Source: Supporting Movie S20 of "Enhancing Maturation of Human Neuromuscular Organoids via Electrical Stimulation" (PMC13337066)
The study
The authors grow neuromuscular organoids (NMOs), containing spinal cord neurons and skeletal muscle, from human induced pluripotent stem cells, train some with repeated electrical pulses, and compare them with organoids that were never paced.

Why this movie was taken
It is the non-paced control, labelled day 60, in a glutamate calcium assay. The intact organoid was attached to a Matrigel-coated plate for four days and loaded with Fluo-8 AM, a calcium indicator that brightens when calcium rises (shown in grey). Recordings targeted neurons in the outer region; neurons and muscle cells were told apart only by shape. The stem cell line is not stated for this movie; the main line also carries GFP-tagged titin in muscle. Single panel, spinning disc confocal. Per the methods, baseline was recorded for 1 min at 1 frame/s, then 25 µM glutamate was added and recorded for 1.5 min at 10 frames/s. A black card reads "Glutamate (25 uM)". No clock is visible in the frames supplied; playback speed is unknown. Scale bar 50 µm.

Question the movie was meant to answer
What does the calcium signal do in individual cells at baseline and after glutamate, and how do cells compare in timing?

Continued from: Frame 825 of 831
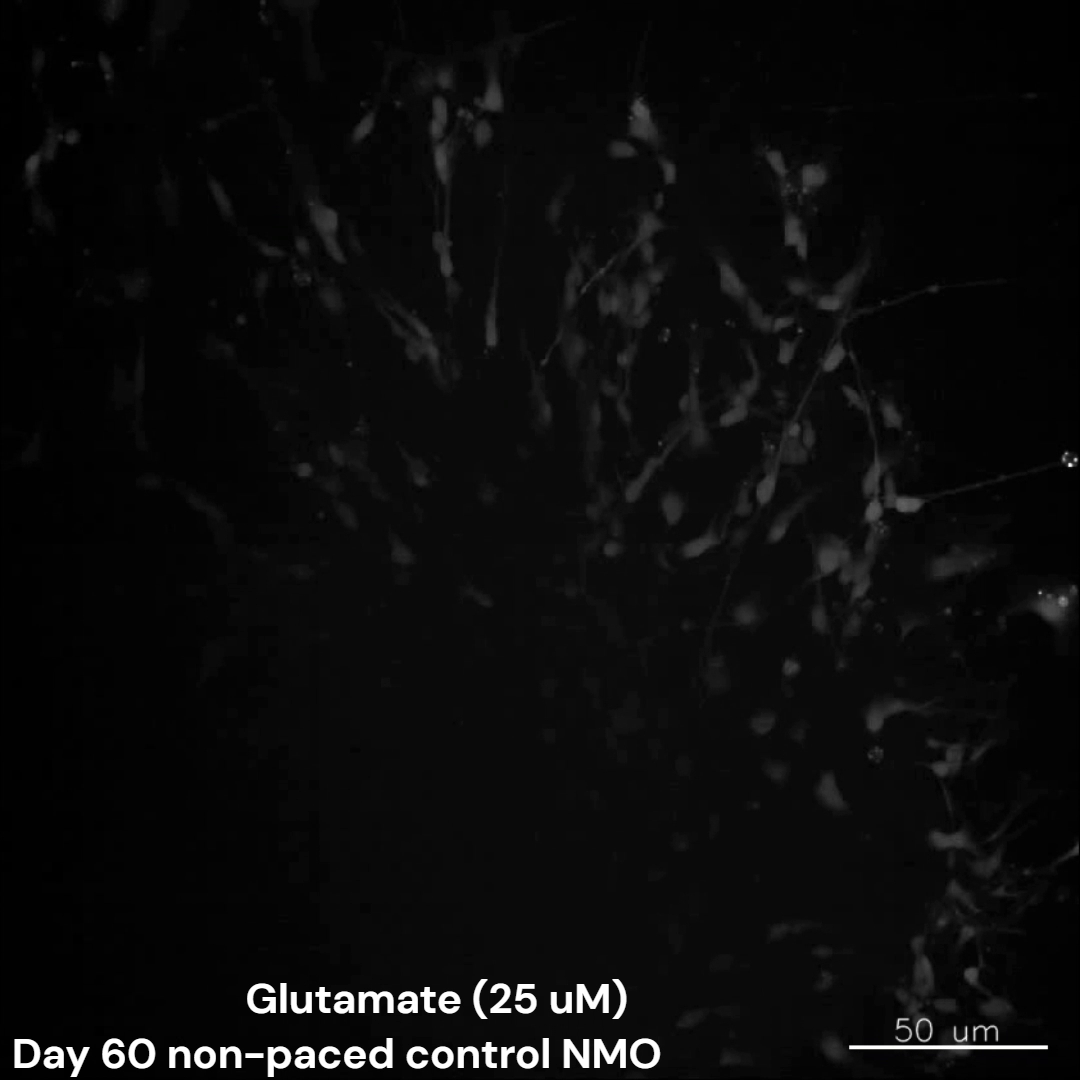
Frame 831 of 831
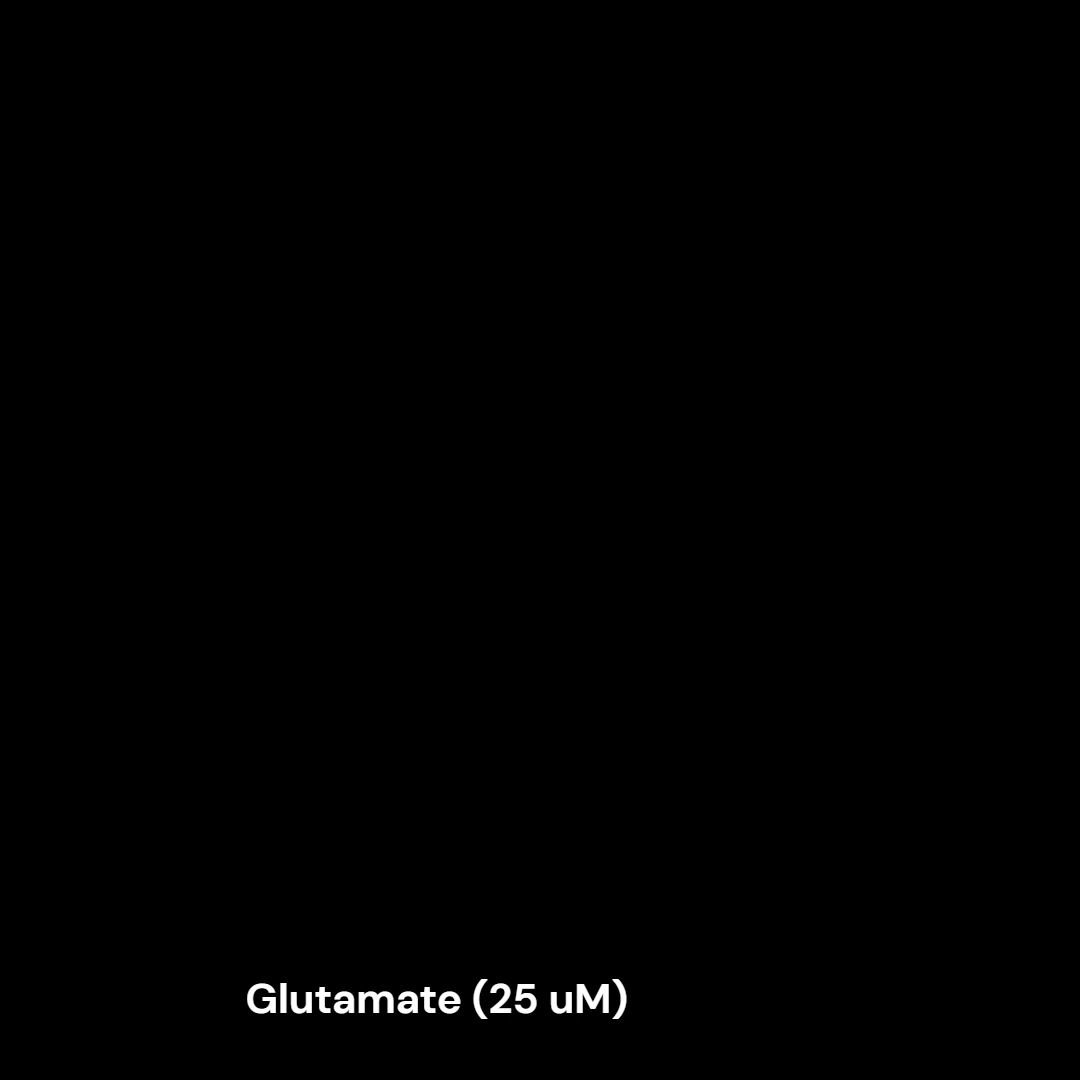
The neuron-like cells are quiet when last seen: the two stacked somata and the displaced cell keep the same dim Fluo-8 signal and outlines, and the intermittently active cell is only slightly brighter at its inner side. The final black frame is simply the end of the image sequence with the caption left on, so it says nothing about calcium loss or cell death.

Over the whole movie, baseline activity was sparse but real, with at least six cells making transients and one firing four times. After glutamate, most outer somata gained a modest signal and a subset rose strongly, at different times and with different clearance; the repeatedly firing cell later resumed isolated transients. This fits cells that differ in receptor number, excitability and calcium clearance, probably with little effective coupling, although uneven drug arrival could also stagger the responses. The typical outer soma ends about 40% below its pre-glutamate level, and cells that never responded fall even further, so bleaching or dye loss is substantial and the final dimness does not show that calcium is below rest. About 710 frames follow the label change, fewer than the 900 expected from 1.5 minutes at 10 frames/s, so my second-scale timings remain estimates. This control alone cannot show what pacing would change.

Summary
Neurons keep cytosolic calcium low with pumps and exchangers. Glutamate opens receptor channels, depolarization recruits voltage-gated calcium channels, and clearance then restores rest. In this unpaced organoid's outer rim, baseline activity (frames 1–115) was sparse but real: at least six cells made local calcium transients, and one rounded soma fired four times (near frames 7, 19, 35 and 53). A few somata and one neurite segment stayed bright throughout. Loosely attached neurites shifted just before the glutamate label appeared (by frame 117), probably from fluid flow.

Two lower-right cells were already brighter in the first frame under the label, and by frame 139 a larger subset had risen, within about 2 seconds if frames are successive at 10 frames/s. The response then broadened: the typical outer soma peaked about a quarter above its earlier level near frame 240 (12 seconds). The two stacked somata had lost most of their excess by 307 (19 seconds), and late risers by 391 (27 seconds). The displaced cell, bright since baseline, faded from about 307 onward. The rounded soma fired again near frames 553 and 699. These times are estimates because playback speed is unknown.

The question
At baseline, most cells hold a steady Fluo-8 signal while a few make brief transients. After glutamate, about 60% of the outer somata that could be followed in stable focus rose by more than 30%, and about a third by more than 50%. In that stronger third, half-rise times ran from under 1 to about 12 seconds after the label. The response was therefore widespread and graded but staggered, with no travelling wave or shared rhythm. A few cells rose twice; later activity was confined mostly to the rounded soma.

The movie answers the question partly. Relative order and spread are clear, but exact latencies are not: the moment of addition is not shown, mixing may be uneven, and frame timing is uncertain. Non-responding cells lost more than half their signal by the end, so bleaching or dye loss distorts slow declines. Cell identity rests on shape and no vehicle addition is shown. A few baseline transients fell close together, too few to prove or exclude weak coupling.

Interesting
First, one rounded soma at the lower edge of the right-hand cluster fired four times before glutamate, responded strongly to it, then fired twice more without its neighbours. It is probably intrinsically excitable, so the late events need not be glutamate-driven. I am confident of the transients, less of the cause. Tetrodotoxin, glutamate-receptor blockers or store depletion, with patch recording, would separate these.

Second, several cells bright at baseline lost calcium signal after glutamate. A round soma below the displaced cell and an elongated inner soma fell while others were rising (frames 139 to 239), and the displaced cell fell later. They may have ended a prolonged depolarization or recovered from calcium stress; dye leak could contribute. My confidence in the cause is low to moderate. A ratiometric indicator, a viability dye and a vehicle-only recording would test this.

Third, the two stacked somata in the upper bundle reached half their rise together (frame 133) and fell back within about 2 seconds of each other. They may share input or gap junctions, so local coupling could exist without network synchrony. I am unsure, since both may simply respond directly; in adult mouse dorsal horn slices, applied glutamate raises calcium mainly through AMPA receptors and the rise far outlasts the firing (PMC3490774). Paired patching, dye transfer and gap-junction or synaptic blockers would help.

